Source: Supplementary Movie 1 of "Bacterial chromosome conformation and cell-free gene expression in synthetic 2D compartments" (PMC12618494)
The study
The authors trap single E. coli K-12 MG1655 cells in flat, semi-open microfluidic compartments, lyse them gently on the chip so that the chromosome stays in the compartment, and examine its conformation, its bound proteins and its activity in a cell-free transcription-translation system.

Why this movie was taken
It is part of the mechanical testing of a transplanted chromosome after lysis, in cell lysis buffer. The chromosome is labelled with HUα-GFP, a nucleoid-associated protein fused to GFP and expressed from a plasmid in the donor cell. A weak electric field (about 5 V/cm) is switched on and off by hand across the compartment. Single panel, widefield fluorescence, in false colour; no colour scale is given, but warm colours presumably mean brighter signal. The round area is the compartment (1.5 µm high); a capillary enters at the top and a thinner one (about 400 nm high) leaves at the bottom. The printed clock runs from 00:00 to 01:54 mins (read as min:s). Scale bar 5 µm.

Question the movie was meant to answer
How does the labelled chromosome behave, in shape and position, while the field is alternated?

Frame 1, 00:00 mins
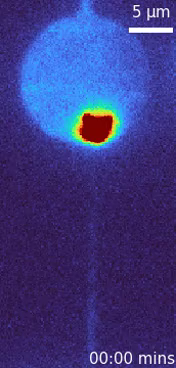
The system is an E. coli chromosome freed from its cell. The intact K-12 genome is about 4.6 million base pairs, a loop roughly 1.6 mm long that supercoiling, bound proteins and cytoplasmic crowding normally fold into a micrometre-sized nucleoid. HU, a small, abundant protein that bends DNA and binds it with little sequence preference, carries the GFP here, so its signal traces the DNA only as long as HU stays bound. Lysis removes the envelope and dilutes the crowders, and bacterial chromosomes freed in similar shallow chambers can swell to tens of square micrometres (B. subtilis, PMC11873781). DNA is strongly negatively charged, so a field should pull it toward the positive electrode; the test is whether it moves, deforms and recovers as one connected body.

At the start the chromosome is still compact, its saturated core about 8 µm² in area, lying against the compartment wall at the mouth of the thin capillary. Its rounded face follows the wall and its opposite face is flatter, with a dimmer fringe that may be looser DNA. One frame cannot say whether the field is on: a pull toward this end should draw loops inward, and no bright DNA strand enters the capillary, so simple wall contact or adhesion is at least as likely as electric pressing. The weak signal through the compartment and along the capillary is probably unbound HUα-GFP, with some out-of-focus light near the mass.

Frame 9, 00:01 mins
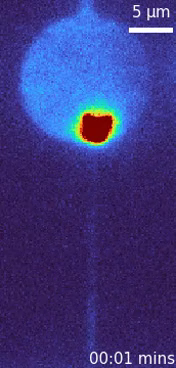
The chromosome stays put and keeps its shape over this second, so something restrains it rather than letting it drift or relax. The centre of its saturated core moves by only about 0.02 µm and keeps the same outline, including the shallow dip between two corners on the face toward the compartment interior, and the dimmer fringe there neither spreads nor retracts. A free coil this size would be expected to jiggle by perhaps a few tenths of a micrometre in a second, even slowed by the shallow chamber. Contact with the wall is enough to explain the stillness, and no electric load is needed: in this study's lysis movie, for which no field is mentioned, a freed chromosome's brightest MukB cluster shifts by only about half a micrometre in eight minutes. Saturation also hides any movement of DNA loops inside the core.

No bright DNA strand has entered the thin capillary, and the weak compartment signal shows no sign of a burst of HUα-GFP coming off the DNA.

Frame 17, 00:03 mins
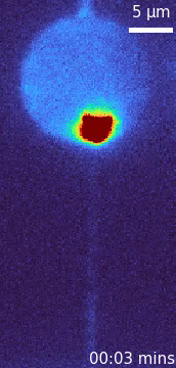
The chromosome still has not visibly moved or changed shape, so whatever restrains it at the mouth of the thin capillary has now lasted about three seconds. The two corners and the shallow dip on its inward face persist, with only edge flicker, so they are unlikely to be a passing thermal fluctuation of a free coil. Either a steady load or wall attachment could preserve them.

The fringe of HUα-GFP signal is about 1.2 µm wide both toward the compartment interior and along one flank, and narrower only where the wall blocks the DNA. Part of it is probably looser DNA around the dense core, with out-of-focus light added. A field pulling toward the capillary should leave the far side looser than the flanks, and that difference is not seen, so the fringe does not point to an electric load. It neither expands nor retracts, and no bright DNA strand enters the capillary.

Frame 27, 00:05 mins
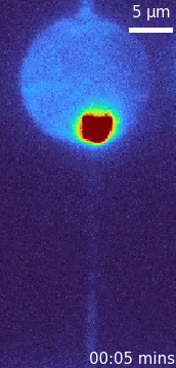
The chromosome is still held at the mouth of the thin capillary, with no visible shift or change in its saturated core over these two seconds. The inward-facing corners and dip persist. The dimmer fringe along one side looks slightly narrower, but this is within the flicker of its edge and the slow dimming of the whole field, so it is not evidence of DNA being drawn in.

About five seconds of stillness also says something about load. A soft DNA coil should swell toward the compartment interior or be drawn into the capillary if the force on it changed, and it does neither. Either a constant force or no force at all fits, with the wall doing the holding in the second case. With no loop in the capillary, a pull toward it is the less likely of the two. No bright strand has entered, so the DNA still behaves as one retained mass.

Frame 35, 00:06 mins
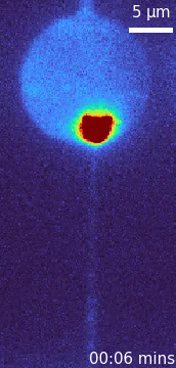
The chromosome's bulk is still held at the mouth of the thin capillary, but its first loops are probably starting to slip in. For most of this interval the capillary keeps its resting signal. Then, from about 6.6 s, HUα-GFP signal in its first 2 µm rises to about four times the usual fluctuation, and by 6.8 s the stretch from 2 to 4 µm brightens too. A signal that starts at the mass and spreads outward fits thin DNA being drawn in from its wall-facing side better than unbound HUα-GFP, which should change along the whole capillary. The strand is very dim, so only one or a few duplexes need be involved.

The saturated core does not respond: it keeps the two inward-facing corners and the dip between them, and its wall-facing side is still round. A small bump in the fringe on one flank comes and goes within the edge flicker, so it does not count as an unfolding event. If the field has just come on, the loops nearest the capillary give way before the bulk deforms.

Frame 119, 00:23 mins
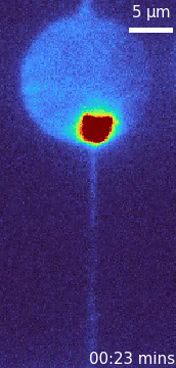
The chromosome has been pulled into the thin capillary and has sprung back three times. HUα-GFP-bearing strands ran in at about 00:07–00:09, 00:12–00:16 and 00:20–00:22, reaching about 12, 15 and 13 µm, with the tip advancing at up to roughly 8 µm per second. The first pull took the least DNA and the second took the most and lasted longest. In the second and third the wall-facing side was drawn into a cone, and a dense clump, probably bunched loops, formed about 2 µm inside. In the third a still fainter signal also reached about 20 µm, either a few very long loops or free protein carried along.

Each time the capillary lost half its signal in about half a second and nearly all of it within two, and the face became round again; at 00:23 a dim thread remains, probably DNA still retracting. The field is probably concentrated in this narrow channel, so nearby loops are pulled hardest while the bulk stays outside. Switching off would let the stretched, supercoiled DNA recoil, driven by entropy and its connection to the mass; field reversal or fluid flow could contribute. The recovered shape argues for elastic behaviour without gross breakage, and the same compact form between pulls is probably the resting, wall-held state.

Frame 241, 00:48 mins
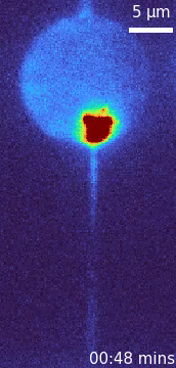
The chromosome is being repeatedly drawn out and recoiling, and its bulk still returns to the capillary mouth. Three more pulls occur here: a weak one at about 00:27–00:29, then, after a rest near 00:32–00:36 in which the capillary empties back to its starting level, stronger ones at 00:37–00:40 and 00:44–00:47. In the last, HUα-GFP-bearing DNA reached roughly 15 µm by 00:46, while the wall-facing side became a cone. A dense clump formed about 3.5 µm inside and grew almost in place as the thinner strand beyond it lengthened. Probably many short loops bunch there, where the pull balances their tether to the mass, and only a few long loops go farther. About twice as much labelled DNA entered as in any earlier pull.

By 00:48 the clump is gone and only a dim thread remains. A similar thread almost vanished by 00:42 before this pull, supporting slow final retraction.

Surface recovery is slower. A small bump appears on the inward face from about 00:35 and brightens through these pulls, and the core's edge recedes by about a quarter of a micrometre on one flank, so some loops have probably rearranged. The unmoved bulk could be wall-anchored or simply too large to enter.

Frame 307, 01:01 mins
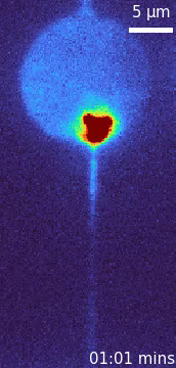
The chromosome behaves as a reusable spring: HUα-GFP-bearing loops enter the thin capillary and withdraw twice more while the bulk stays at its mouth. After the pull of 00:51–00:54, the thread both shortens and dims until the near capillary is almost empty by 00:57. Retreat toward the mass fits tethered DNA recoiling better than free protein drifting away. Half the signal goes in about 0.4 s and nine tenths within about 1.4 s, probably the bunched, strongly stretched loops; a fainter tail lasts another second or two, probably the few longest loops dragging along the narrow walls.

The next pull sends DNA about 9 µm in by 00:58 and 13–14 µm by 01:00. The clump re-forms and creeps from about 2 to 3 µm inside, so it is not fixed at one wall site. By 01:01 only a thread remains, much as at 00:48.

The inward bump rides through both pulls and is gone only at 01:01. It therefore marked an arrangement of surface loops that lasted some 25 seconds, far longer than the recoil, without being permanent. The fringe is wider along one flank than at the start but not toward the interior, so loosening, if that is what it is, is local.

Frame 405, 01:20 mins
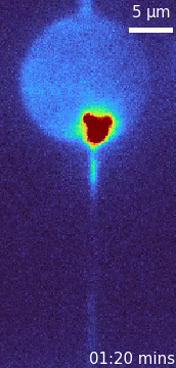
The chromosome still works as a tethered spring after three more pulls, at about 01:05–01:07, 01:12–01:14 and 01:18–01:20, with no sign that it is unravelling or coming loose. Loops reached about 13 µm each time, no farther than before, and the near capillary was almost empty by 01:16–01:17. More HUα-GFP-bearing DNA enters with each of these pulls and the clump lies deeper, near 4, then 5, then spread over 3–6 µm. The saturated core gives up about a fifth of its area while stretched and regains it between pulls, so the DNA comes from the core and goes back; saturation could hide small losses.

At 01:19–01:20 the strand's tip hardly advances while the elongated clump holds its place. The longest loops have probably neared a balance between electric pull and elastic tether, although a stopping point so alike in every pull could also mark a change in the channel. A smaller bead about 9 µm in returns at exactly the same depth, so it is probably a channel feature rather than bunched loops.

By this frame the recoil has begun: within half a second the clump has collapsed, the strand has shortened to about 5 µm and the cone is blunting.

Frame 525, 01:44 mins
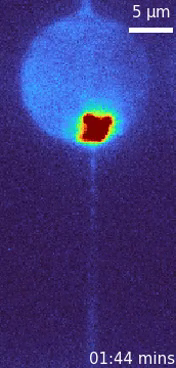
The chromosome goes through its longest and deepest stretch, recoils, is pulled once more, and then comes to rest. From about 01:24 to 01:29 loops fill the thin capillary to 13 µm within a second and then creep to about 15 µm. Several HUα-GFP clumps form: the nearer ones stay at about 4 and 6 µm while a deeper one slides from roughly 7 to more than 10 µm at about 1 µm per second before it stalls. The core narrows to a steep cone and gives up about a third of its saturated area. Loops probably slide past one another slowly under the sustained pull. The links still hold, because half the signal is gone in about 0.6 s and nearly all within 1.5 s once the pull ends, and the core's area returns. A pull at 01:33–01:36 repeats this more briefly.

From 01:38 no further pull comes, and the field is probably off. A dim thread fades but stays above its starting level in the first few micrometres, perhaps a few trapped loops. The wall-facing side, round at first, was already flatter by 01:31, and one corner now creeps another 0.1–0.2 µm along the wall, slower than the elastic recoil. The bulk neither drifts away nor swells inward, which favours wall attachment, although weak flow could also hold it.

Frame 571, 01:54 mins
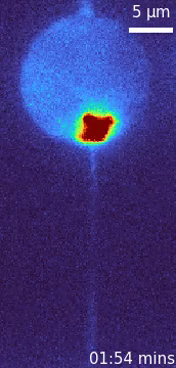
The chromosome stays at rest for these ten seconds: no new pull occurs, and the bulk neither drifts nor swells. With the time since 01:38, this rest has lasted about 16 seconds, far longer than the one to two seconds of recoil, so the fast elastic recovery is complete. The field is probably off.

Slower changes go on. The outer edge of the wall-side corner creeps another 0.1–0.15 µm along the wall until about 01:48 and then stops, against the general dimming of the field, so some loops are probably still settling there. The faint HUα-GFP thread in the first few micrometres of the capillary slowly brightens, by roughly a fifth, while the compartment does not. Loops working their way in, or HUα-GFP gathering on DNA or wall there, would fit better than free protein alone.

A free coil should by now have wandered measurably and rounded up, yet the inward corners and dip persist, which strengthens the case for wall attachment or internal links between DNA segments, though a weak steady flow or field remains possible. Overall, the chromosome behaves as one connected, largely elastic body: its accessible loops stretch and return. Allowing for the dimming, its outline covers nearly the same area as at the start, so no large loss shows, although saturation hides rearrangement inside the core.

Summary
The system is an E. coli chromosome freed from its cell, traced through bound HUα-GFP. DNA carries negative charge along its length, so a field can pull loops into the thin capillary while connections to the bulk resist.

The chromosome rested at the capillary mouth until about 00:07. Thirteen pulls followed, up to about 01:36: twelve lasted 2–3.5 seconds and one, 01:24–01:29, nearly six. In each, part of the DNA ran about 12–15 µm into the capillary. When the pull ended, half the signal left in about half a second and nearly all within one to two seconds. The bulk stayed at the mouth, its wall-facing side often becoming a cone. In the last, strongest pulls the saturated core gave up about a third of its area and regained it. Peak signal in the capillary rose about fourfold from the first pull to the last, though not steadily, and clumps tended to lie deeper.

From about 01:38 the chromosome rested. Allowing for about 15% general dimming, its outline covered nearly the same area as at the start, so no large loss of DNA shows. Its wall-facing side was flatter, though, and a faint thread remained in the capillary. It is largely elastic, with some lasting change.

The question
The movie answers this partly. The chromosome changes shape much more than position: its accessible loops stretch into the capillary and retract, while the centre of its saturated core shifts by less than about 0.3 µm even during pulls. The frames at 00:05 (rest), 00:23 (retracting thread), 01:27 (stretched) and 01:54 (final rest) show this, and the kymograph shows all the cycles. In the later pulls the far end clearly empties before the near end, as expected for tethered DNA.

The movie carries no field trace, so matching pulls to field-on periods is inference, and field-off cannot be separated from reversal. It also cannot show why the bulk stays put: wall attachment, weak flow or a mass too large to enter all remain possible. Stillness alone is no sign of a field, because a freed chromosome in this study's lysis movie, for which no field is mentioned, also stays nearly in place for minutes. Dense bacterial DNA has been seen to adsorb to chamber walls in a similar device (PMC11873781).

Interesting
1. More HUα-GFP-bearing DNA enters in later pulls, despite the general dimming. Repeated pulling may loosen loops or break DNA-protein links, though a stronger hand-applied field could do the same. I am confident in the trend, not its cause. Test: identical, recorded pulses with long rests, repeated with crosslinked DNA-binding proteins.

2. In the longest pull, one clump slides from about 7 to more than 10 µm at roughly 1 µm per second and then stalls, yet the DNA clears within about 1.5 seconds at the end. Slow creep with fast recoil suggests loops sliding past one another before elastic links pull them back. Moderately sure. Test: vary pulse length, and compare relaxed with supercoiled DNA using a nicking enzyme.

3. A faint thread occupies the first few micrometres of the capillary at 01:54 but not at 00:00. It strengthens over later rests and slowly brightens in the last 15 seconds while the compartment does not. It may be a few trapped loops still working inward, or HUα-GFP gathering on the wall. Low confidence. Test: add a DNA dye or DNase. By contrast, the bead at 9 µm and the fading of the strand beyond about 12.5 µm recur at fixed depths, so they are probably channel or imaging features, and the similar reach of every pull may partly reflect the channel.

